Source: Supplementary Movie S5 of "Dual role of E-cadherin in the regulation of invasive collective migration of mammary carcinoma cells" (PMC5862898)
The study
The authors film cultured 4T1 cells, a metastatic mouse mammary carcinoma line, plated sparsely, and examine how the cells move and how they are connected to their neighbours, including by thin membrane extensions the authors call tethers.

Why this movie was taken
To test the effect of removing and then restoring extracellular calcium. Unmodified 4T1 cells were grown for 24 h on a dish coated with 10 µg/ml fibronectin. EGTA, a calcium chelator, was added at 1 mM (label in the first frame, 0 min). After 60 min the medium was replaced with fresh calcium-containing medium and imaging continued for about another 60 min. Single panel, phase contrast, 10x/0.3NA objective, no fluorescent marker. One frame per minute; the printed clock runs from 0 to 121 min. White arrows point to tethers the authors tracked. Scale bar 50 µm.

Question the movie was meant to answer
How, if at all, do the cells and the tethers between them change when extracellular calcium is chelated and when it is restored?

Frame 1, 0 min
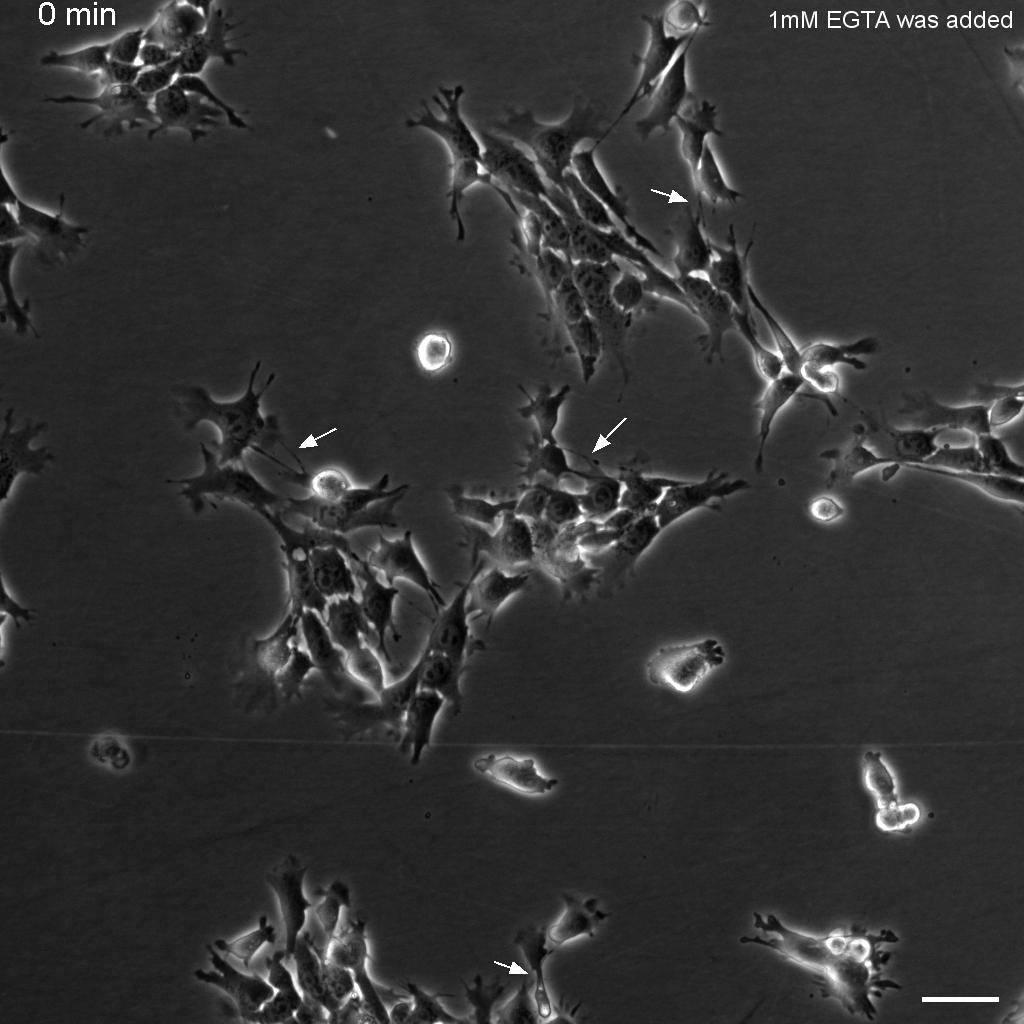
The 4T1 carcinoma cells are sitting in loose islands, gripping both the fibronectin and one another. Integrins normally anchor each cell to the matrix while actin pushes out protrusions and myosin II pulls the body along. These cells are known to keep E-cadherin despite being metastatic, and its extracellular domains need bound calcium to stay rigid and hold a partner on the next cell. EGTA strips that calcium but largely spares magnesium, which can support integrins, so the test should weigh more on cell–cell than on cell–matrix adhesion. If cadherins hold the tethers, these should release or retract, and restored calcium should allow contacts to re-form. If tethers are mainly stuck to the substrate or are continuous membrane, they should persist.

At 0 min the chelator has had no time to act, so this is effectively the baseline. Most cells are flat and spread, with jagged, spiky margins, so matrix adhesion is strong. Neighbours abut within islands, though bright clefts show the contacts are incomplete. The arrowed tethers are thin strands bridging cells whose bodies have separated, probably remnants of earlier contacts drawn out as cells moved apart. A few rounded, bright cells are probably dividing, poorly attached or dying; one frame cannot say which.

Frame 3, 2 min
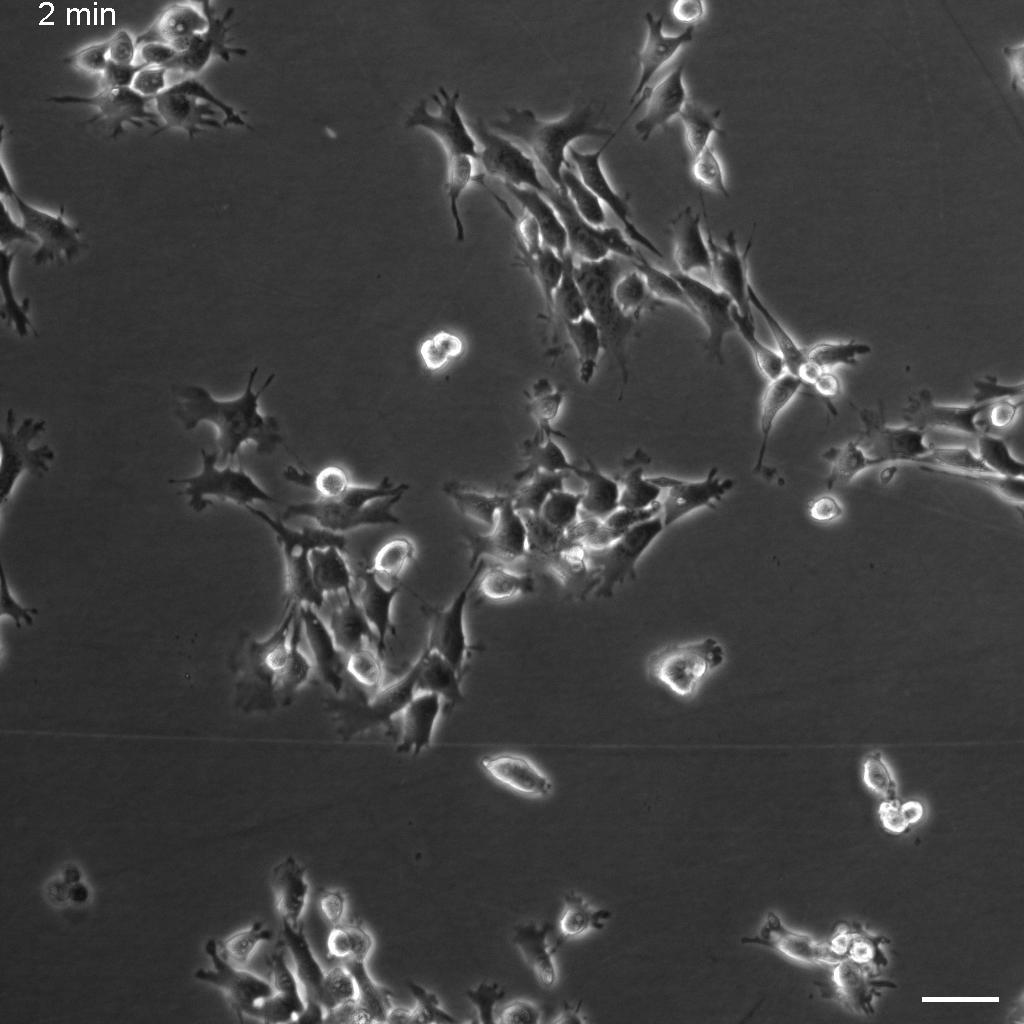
Chelation is already releasing cell–cell adhesion, within one to two minutes. This speed fits cadherin bonds failing directly as calcium leaves their extracellular domains, rather than slow loss of the protein. Once a junction lets go, myosin tension it had balanced can pull each cell inward: gaps widen within islands, and several edge cells shorten and turn round and bright, some by 1 min.

The arrowed tethers respond on the same schedule but not uniformly. The lowest has drawn back toward its cell by 1 min; the central one is beaded at 1 min and gone by 2 min. In the left pair, the thicker strand breaks from its upper cell by 1 min, while the thinner one lingers faintly. The upper strand also survives as a fine line below its rounding cell; focus softens after the first frame, so faintness alone is not loss. The failures favour calcium-dependent attachment at some tether ends, though general contraction could also have pulled them loose.

Most cells keep spread, spiky margins, so matrix adhesion largely holds. The isolated round cell becomes two-lobed, so it was probably mitotic and is now cleaving, independently of EGTA.

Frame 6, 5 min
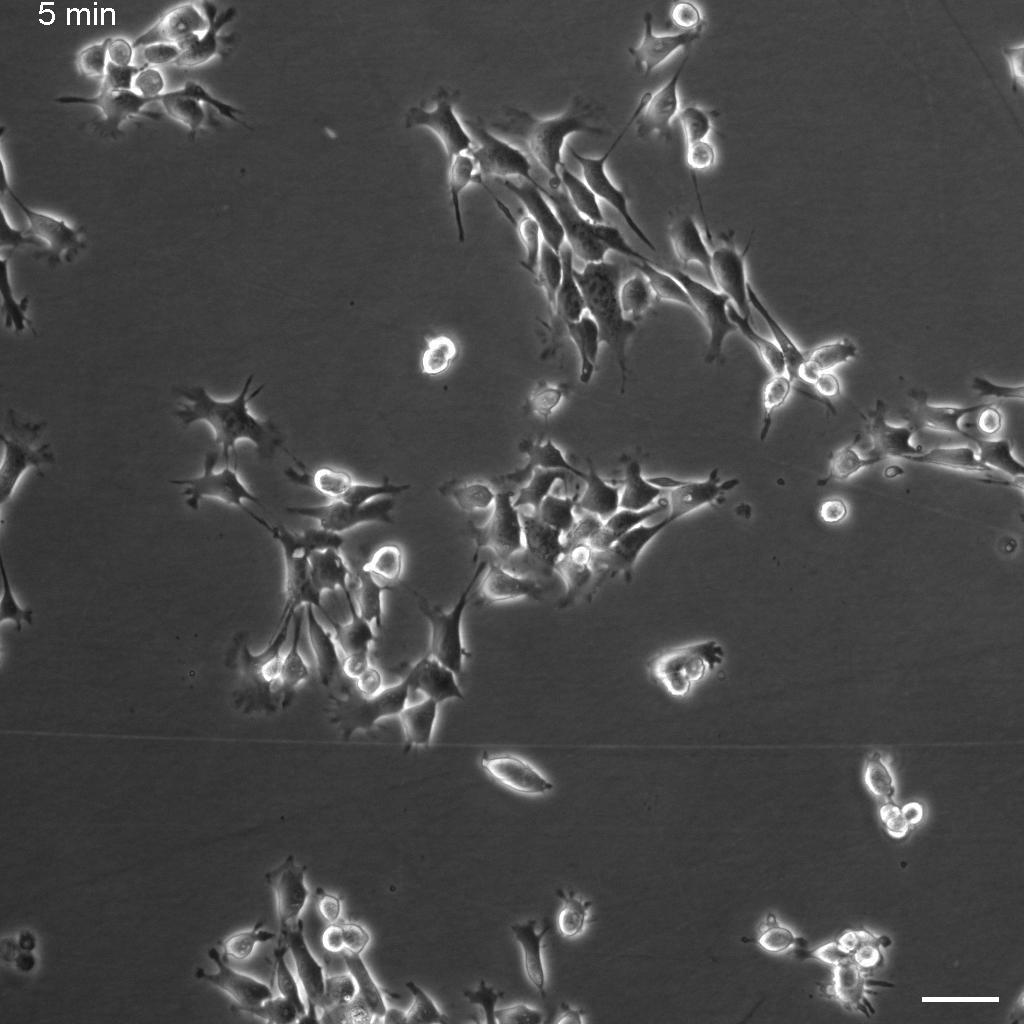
The islands are now loosening cell by cell, as bodies pull inward while their tips stay gripped. This fits myosin contracting cells whose cadherin contacts no longer balance the tension. In the upper island, clefts between neighbours widen and bodies narrow; the cell at the end of the right-hand chain shortens progressively from a spindle to an oval with a thin tail. Near the lower right, one cell draws away from its cluster and rounds up.

Not every link fails. The arrowed upper tether is still in place: as the lowest cell of the upper chain rounds, the strand lengthens into a straight, taut line to the island below, clear at 4 and 5 min. The thinner arrowed strand at the left also remains, and another strand still spans to the upper chain. These may be held by residual adhesion, membrane continuity or substrate anchorage.

Many spiky margins remain, so matrix grip weakens less than cell–cell contact. The solitary spindle also shortens, though modestly, from about 58 µm to 50–54 µm, so contraction is not confined to cells that have just lost an island neighbour.

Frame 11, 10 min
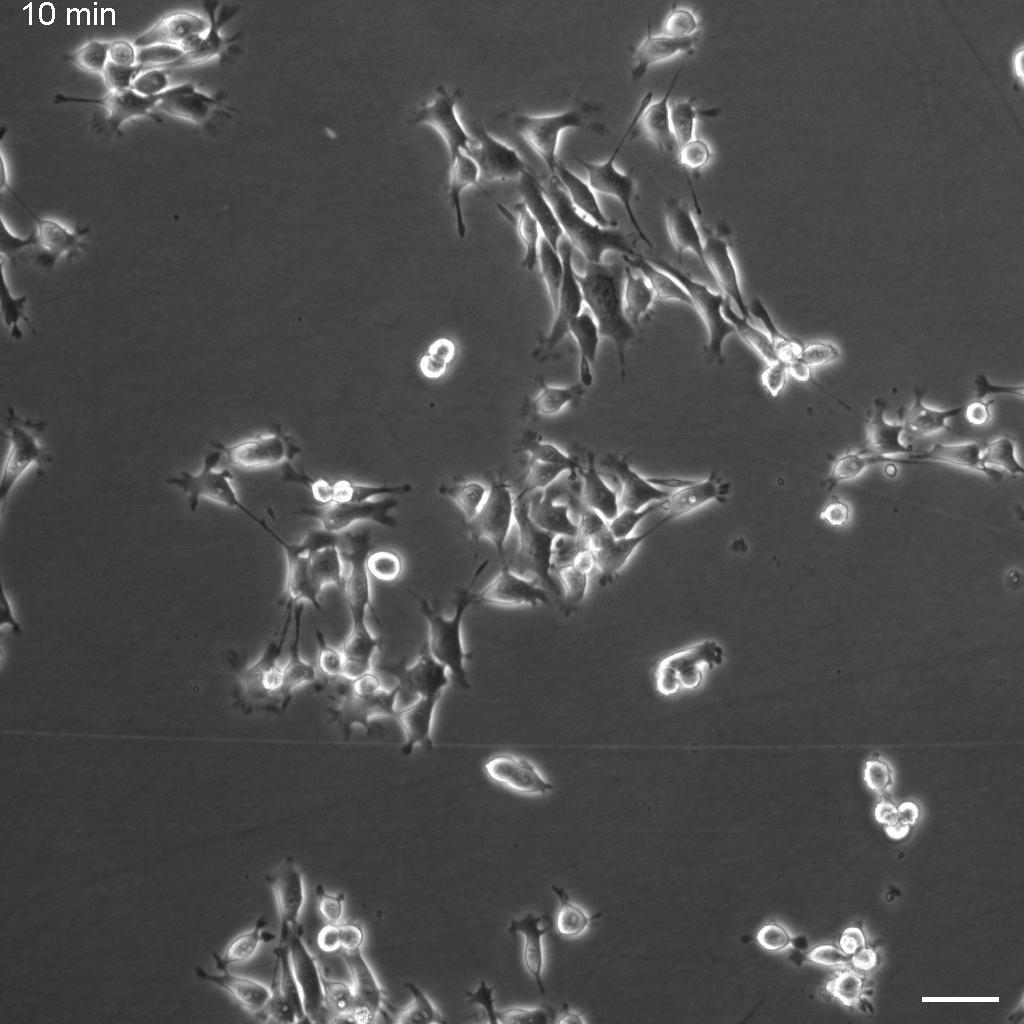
The tension in the islands is now being released partly in sudden failures rather than only by slow contraction. The outer cell at the top of the left-hand island loses some arms by 6 min, then collapses to an oval by 7 min and barely changes afterward; its remaining arrowed tether is lost with the collapse. Such a jump probably means its last contacts or matrix grips gave way under stored myosin tension. At the tip of the right-hand chain, cells gather into a rounded clump, still joined to the right-hand group by a faint, beaded thread that has spanned this gap since the start.

Some links still hold: the arrowed upper tether below the upper chain, and the strand joining the left-hand island's lower outer cell, also star-shaped, to its island. At the left edge, a shrinking cell body stays tied to its neighbour by a straight strand, so contraction can draw tethers out as well as break them.

The small cell between the upper and central islands loses its strand to the lower one yet spreads toward the upper, so protrusion still works. The isolated pair separates into two distinct lobes, and another round cell cleaves by 7 min, supporting continued cytokinesis.

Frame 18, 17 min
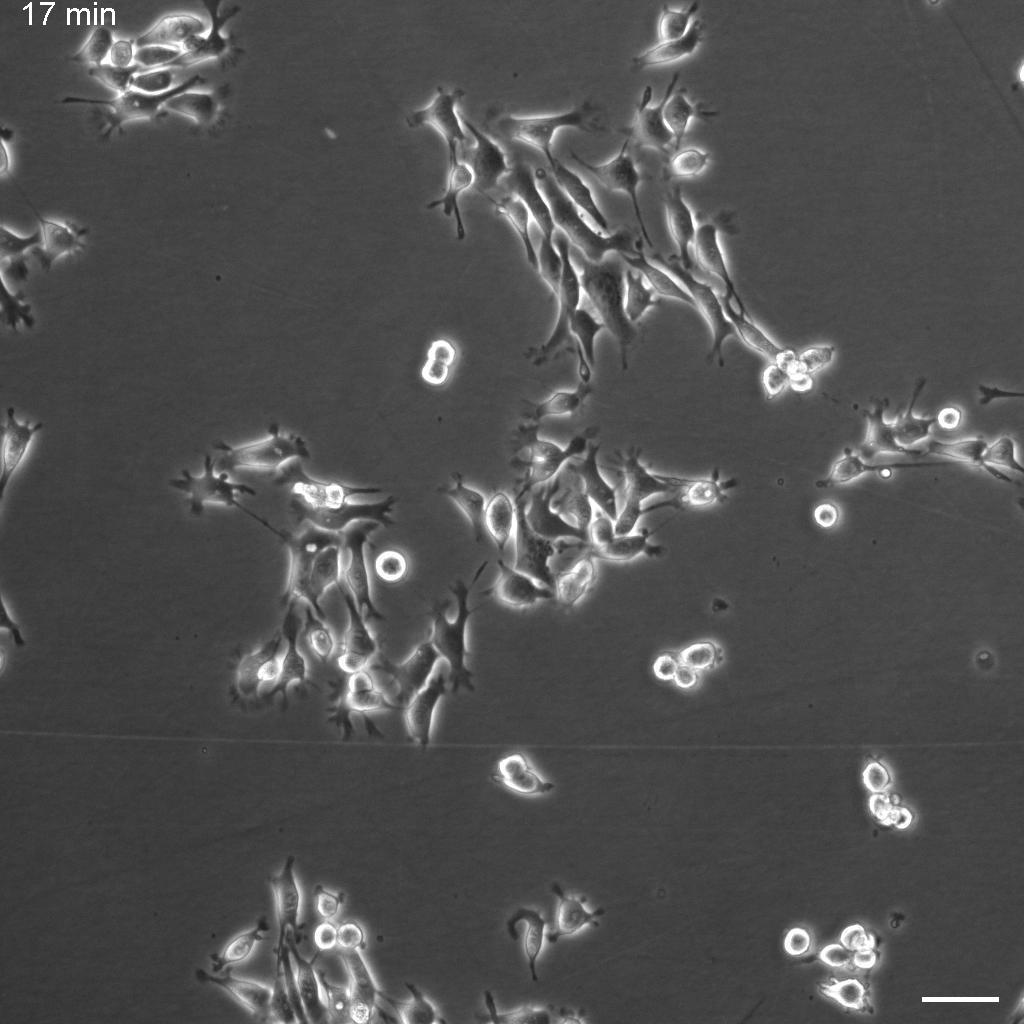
The carcinoma cells are now separating into individual contractile units, while some keep their matrix grip and protrusive activity. Within the central island, a cell at its left side draws into a distinct oval, and clefts open around cells on the lower right. A trio below that island resolves into three rounded bodies by about 14 min, and a cell in the lower-right group loses its pointed ends and becomes spherical. This fits myosin pulling in cells whose cadherin contacts have weakened, with matrix grip now failing in some too.

The long process from the upper chain to the big island below is gone, and the arrowed upper tether disappears after about 12–14 min. The strand tying the left star-shaped cell to its island survives, and in the right-hand group a retracting body exposes a long straight strand from about 14 min. Tether stability therefore varies, perhaps with anchorage.

The solitary spindle shortens to about 40 µm and by 16–17 min resolves into two joined bodies, so it is probably two closely apposed cells, or one already cleaving, rather than a lone interphase cell. The oval cell above the left island flattens and regains spiky edges, so its collapse was not final.

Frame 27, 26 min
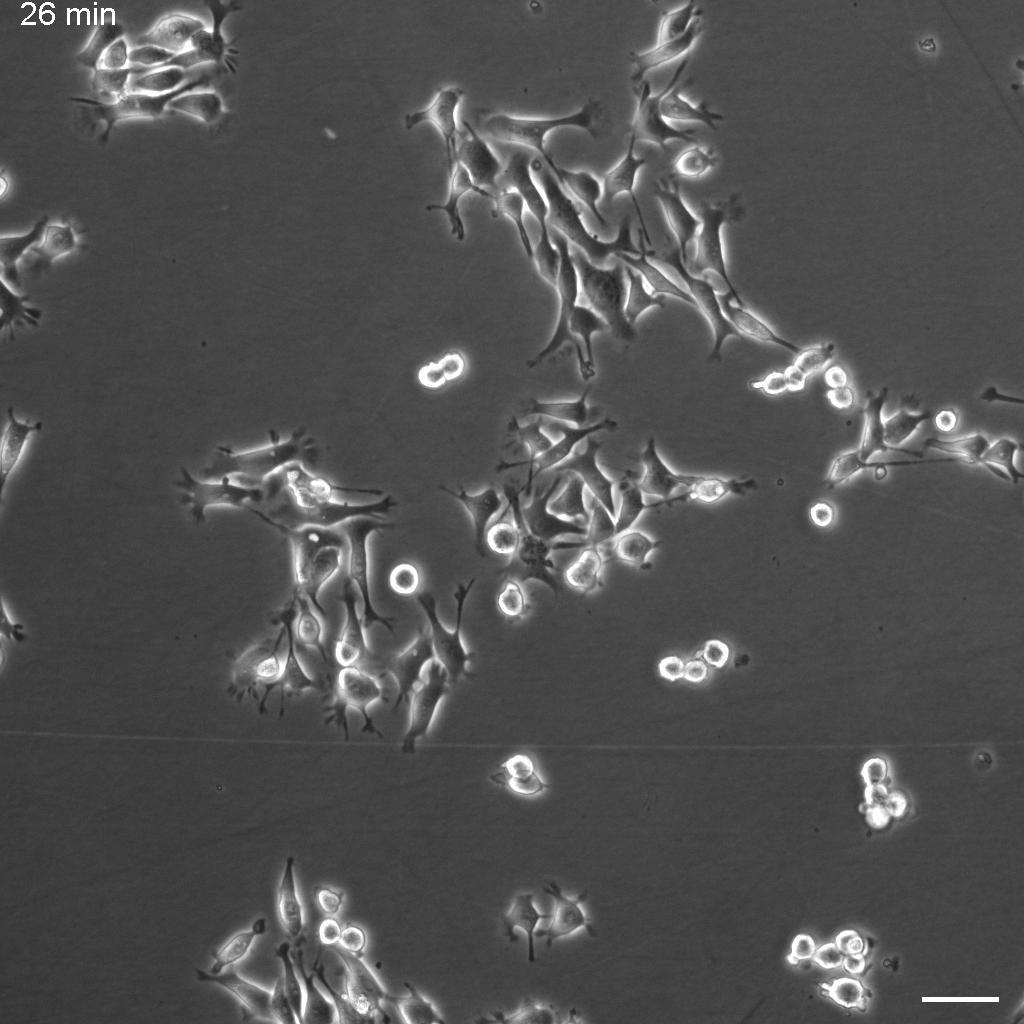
Loss of calcium-dependent cohesion is now exposing how firmly each cell holds the matrix. At the lower edge of the central island, one cell keeps a few gripping tips through 24 min, then by 26 min is a sphere clear of its neighbours. The left-hand oval had already rounded by about 20 min, and a lower-right cell follows more gradually. Interior cells become angular, linked by narrow arms across open gaps, as expected if myosin tension pulls them between surviving anchor points.

The clump ending the right-hand chain stays compact until 24 min, then loosens into a row and a separate pair, so its cells were probably barely attached.

The strand at the left edge is gone as its cell rounds up. The left star-shaped cell instead extends toward its island, shortening the strand between them. A rounded cell beside the upper island also respreads, so contraction remains reversible. The upper-left island stays compact, showing that the response is uneven.

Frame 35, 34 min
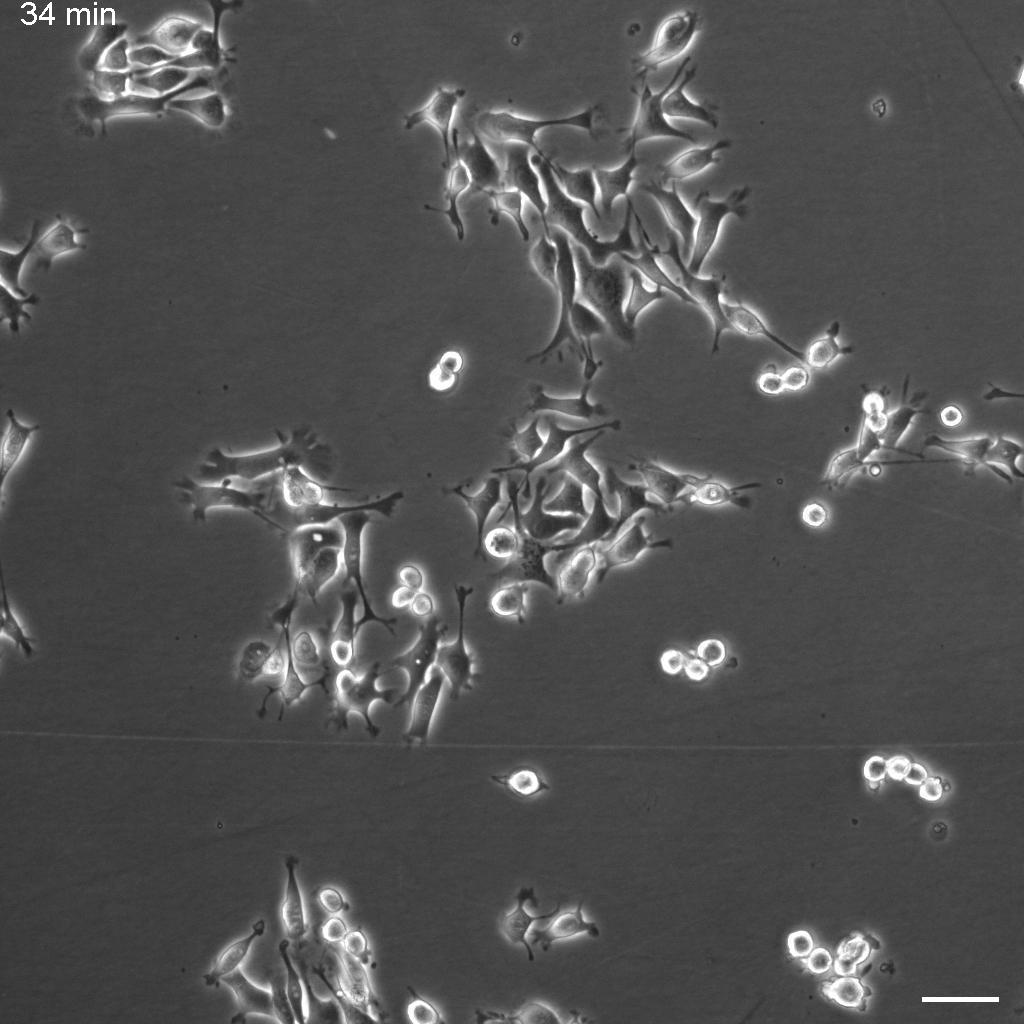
The carcinoma cells are now splitting between those rebuilding their grip on fibronectin and those that have almost lost it, while calcium remains chelated. At the lower right edge of the central island, a rounded cell sends out dark tips from about 29 min and flattens, and a cell beside the upper island becomes a spindle. A cell at the bottom of the left-hand island, which had kept its gripping spikes, pushes out a new side arm. Integrins and actin can therefore support respreading here, probably helped by magnesium. Others still contract: the two joined bodies of the former solitary spindle draw together into one compact, bright mass.

The round cells below the right-hand chain tumble from a clump into a row by 31 min yet stay together, and a nearby pair shifts as a unit. Weak anchorage with residual membrane links or calcium-independent adhesion could explain this. The thin process joining the right-hand chain to its end cell also persists.

The isolated sphere beside the left-hand island becomes three smaller lobes from about 28 min, probably a multipolar division, which carcinoma cells are known to undergo.

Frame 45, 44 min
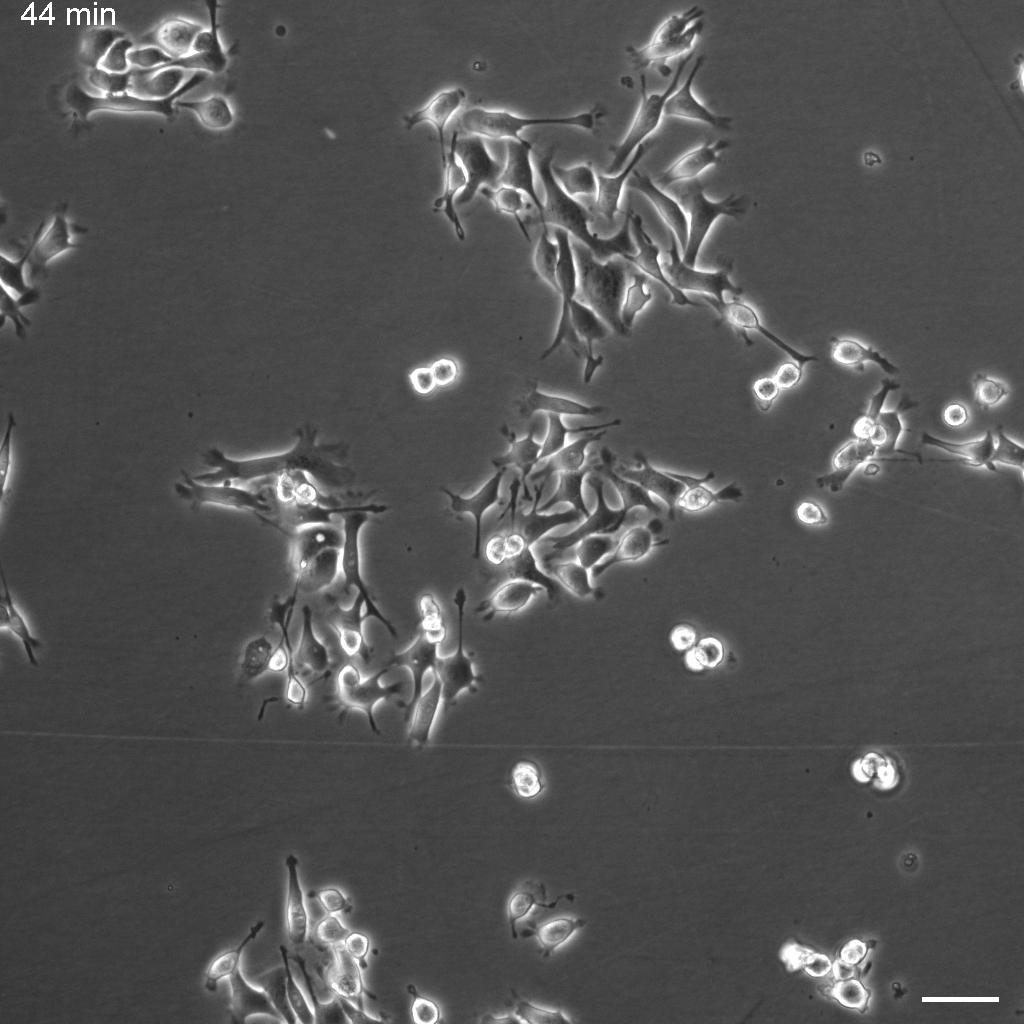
The cells still in low calcium are being sorted by their individual grip on the matrix, and weakly held ones can keep neighbours without spreading. The right-hand chain's end cell moves away from the long process that reached it, yet the process stays straight with a splayed tip. It therefore does not need that partner, and substrate anchorage is its likelier support. Between the upper and central islands, the close approach opens into a clear gap.

The compact mass left by the former solitary spindle loses most of its remaining tips and shows two lobes again. Two bodies were already distinct before it compacted, so a stacked pair coming apart is likelier than a fresh mitosis. In contrast, a rounded cell at the central island's lower edge flattens and regains tips.

The row of spheres folds into a clump from about 39 min, and the trio tightens, which fits residual links with little anchorage, perhaps helped by fluid motion. The sphere on the central island's left side becomes two by 41 min, probably by cytokinesis.

